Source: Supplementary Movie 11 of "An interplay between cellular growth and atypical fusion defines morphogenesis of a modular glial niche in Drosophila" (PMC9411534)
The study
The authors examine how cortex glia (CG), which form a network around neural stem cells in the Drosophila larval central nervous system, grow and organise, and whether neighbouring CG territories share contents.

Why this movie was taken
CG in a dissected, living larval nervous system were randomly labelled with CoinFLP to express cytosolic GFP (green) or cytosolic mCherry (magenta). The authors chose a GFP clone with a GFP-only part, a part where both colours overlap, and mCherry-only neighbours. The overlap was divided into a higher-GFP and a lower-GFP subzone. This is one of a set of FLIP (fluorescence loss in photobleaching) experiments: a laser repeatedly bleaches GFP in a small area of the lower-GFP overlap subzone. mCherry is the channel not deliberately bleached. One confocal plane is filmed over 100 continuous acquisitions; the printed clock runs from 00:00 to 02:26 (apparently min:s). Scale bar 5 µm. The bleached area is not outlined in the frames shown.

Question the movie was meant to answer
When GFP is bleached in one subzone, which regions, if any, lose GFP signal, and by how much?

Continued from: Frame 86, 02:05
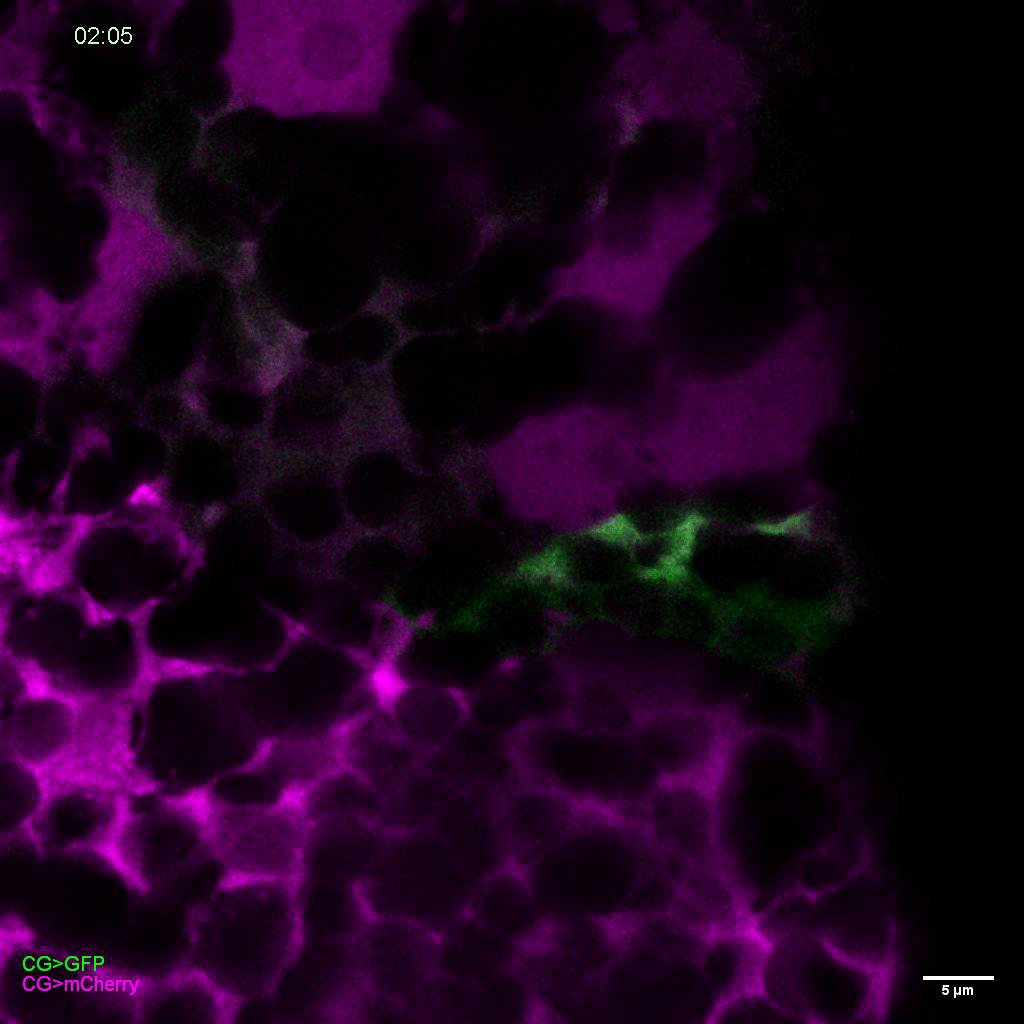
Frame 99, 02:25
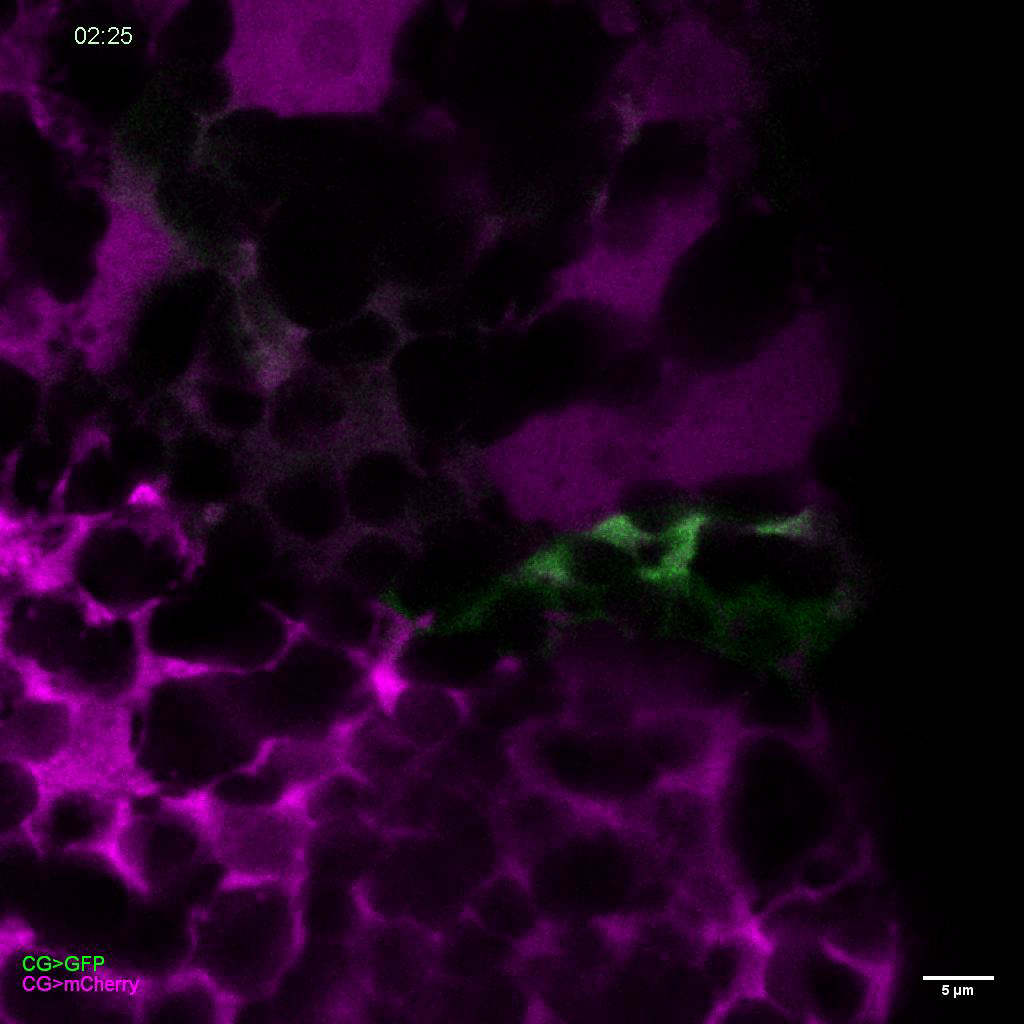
The mesh ends the test still losing GFP slowly, at about 14% of its starting level, while the GFP-rich processes, the sheet and the neighbouring mCherry-only glia match their state twenty seconds earlier to within flicker. The decline has slowed steadily without an established floor; residual out-of-plane signal could account for part of what remains.

Over the whole movie, GFP drained from the mesh, presumably the bleached lower-GFP subzone, by about half in the first 30 seconds and to about a third by 50. The higher-GFP overlap kept close to nine tenths, and the presumed GFP-only sheet about two thirds, with no front of loss from its mesh end. The strand leading deeper kept little more than half near the mesh and most of its GFP farther away. Cytoplasm therefore seems continuous within the mesh, slowly joined to the strand, and not freely shared with the other GFP territory. If fusion did mix these glia, it probably left bounded compartments, through incomplete or transient exchange or a connection since closed. One plane and one bleached site cannot separate these, nor exclude differently recombined or unconnected cells.

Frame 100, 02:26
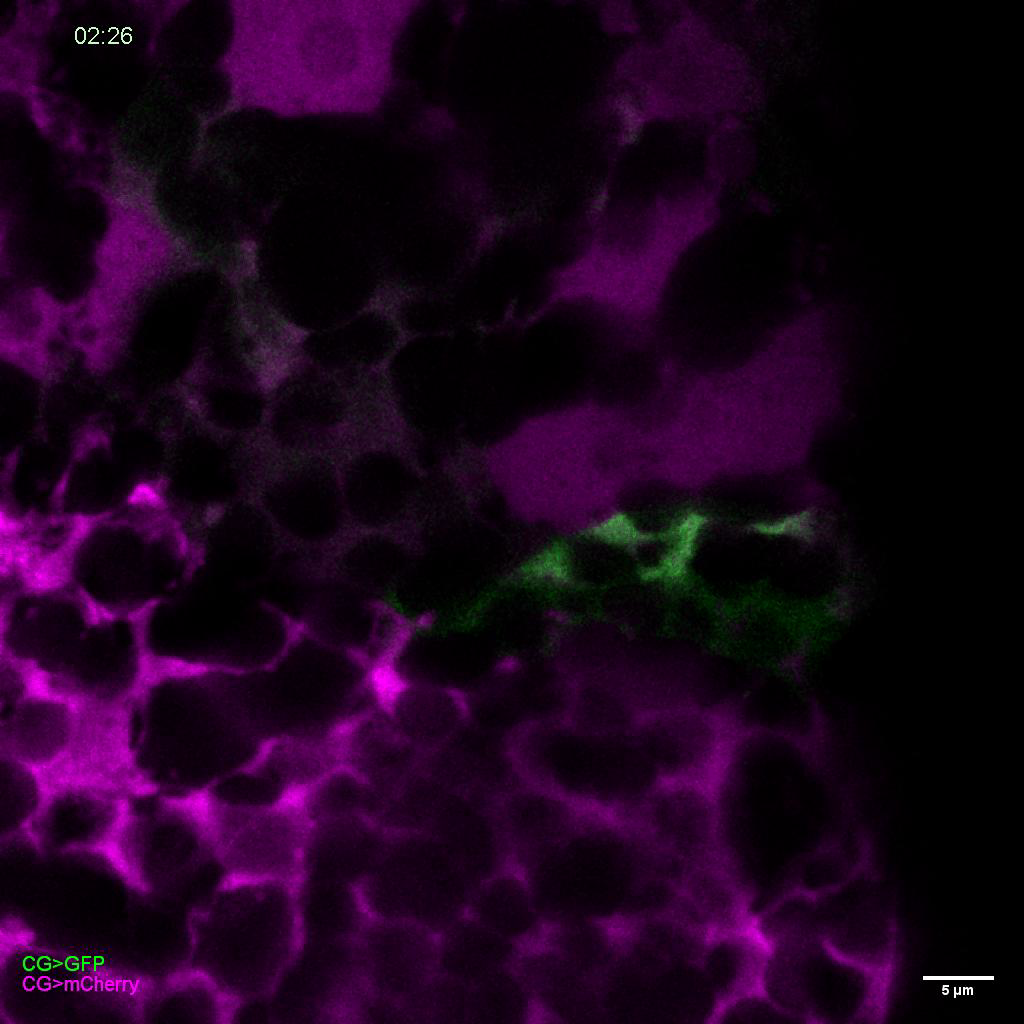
The cortex glia show no visible change over this last second. At its recent rate the mesh would lose less than 1% of its remaining GFP in that time, which is below flicker, and the GFP-rich processes toward the tissue edge and the sheet beside them keep their signal. Slight differences along the mCherry-only processes are no larger than that flicker, so they do not indicate movement or loss of reporter.

One second is too short to test slow exchange, so this frame adds little to the earlier case for separation. Because the mesh was still declining in the preceding seconds, its faint remnant cannot be taken as an immobile fraction; it may simply be the slow tail of drainage, with some resupply from the strand or from cytoplasm outside the plane. Stopping the laser and watching for GFP recovery would help distinguish these, and bleaching GFP in the bright processes would show whether they share cytoplasm with the mesh or the sheet.

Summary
Cortex glia wrap neural stem cells and their progeny in thin, branching cytoplasm. CoinFLP labels these glia randomly, and repeated bleaching tests which territories share mobile GFP now. At 00:00, GFP fills a mesh around several cell bodies, bright processes toward the tissue edge and a dimmer sheet beside them. Loss began beside the mCherry-only network and spread through the mesh, which held about two thirds of its GFP at 00:10, half at 00:29, a third at 00:48, a quarter at 01:27 and 14% at 02:25. The decline slowed but did not stop, and the pocket farther from the presumed laser site always lagged, as expected of diffusion toward a sink around the enclosed cell bodies. mCherry mostly stayed in place, so leakage or large focus drift is unlikely. The bright processes kept nearly nine tenths of their GFP. The sheet lost about a third, mostly in the first ten seconds and without an advancing front. Strands extending deeper from the mesh drained slowly. Cytoplasm thus appears continuous across the mesh but restricted at its borders.

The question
Mostly answered. The mesh, presumably the lower-GFP overlap subzone, loses about 85% of its GFP, out to fine processes roughly 20 µm from the presumed laser site. The bright processes, probably the higher-GFP overlap, lose about 12%, although their near end is only about 17 µm from that site. In a companion movie of the same clone with mCherry bleached instead, they lose a similar fraction, so free present-day exchange with the mesh is unlikely. The presumed GFP-only sheet shows a similar early drop in that movie, so this part is probably an imaging effect; a further slight late loss is unexplained but spares the end nearest the mesh. The mCherry-only neighbours have no GFP to lose, so they cannot report GFP exchange. Percentages come from displayed brightness, which may exaggerate loss in the dimmest parts, and the unmarked bleach site and single plane leave slow connections uncertain.

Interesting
1. The strand extending deeper from the mesh keeps little more than half its GFP near the mesh and most of it farther away, with a sharp step where it joins. When mCherry was bleached in the mesh in the companion movie, the same strand slowly lost mCherry while its GFP held. A branch joined by a narrow neck is therefore favoured over a third, separate pool. Confidence is moderate, since its mCherry also dims by about a quarter here. Bleaching the strand and imaging in three dimensions with a membrane marker would test this.

2. Several round profiles 4–5 µm across inside the mesh carry faint GFP at 00:00 and fade at least as fast as the cytoplasm beside them. In other cells, nuclei lose GFP later than the bleached cytoplasm because the nuclear envelope delays exchange (PMC5780497). That argues for neurons seen through thin glia above or below, over glial nuclei. Confidence in the loss is fairly high, but lower in its cause. Nuclear, glial and neuronal markers with thin z-sections would separate these.

3. GFP loss stops abruptly at the bright processes, although both territories contain both reporters. Roughly their outermost micrometre facing the mesh does fade, which could be overlapping mesh cytoplasm or a very slow leak. A past fusion that later closed could explain the boundary, as could separate recombination in polyploid glia. The reporter balance cannot decide, because earlier bleaching probably altered it. Confidence in a present barrier is moderate to high, but low in its history. Photoactivating one territory, following clones over time and locating membranes by electron microscopy would help.

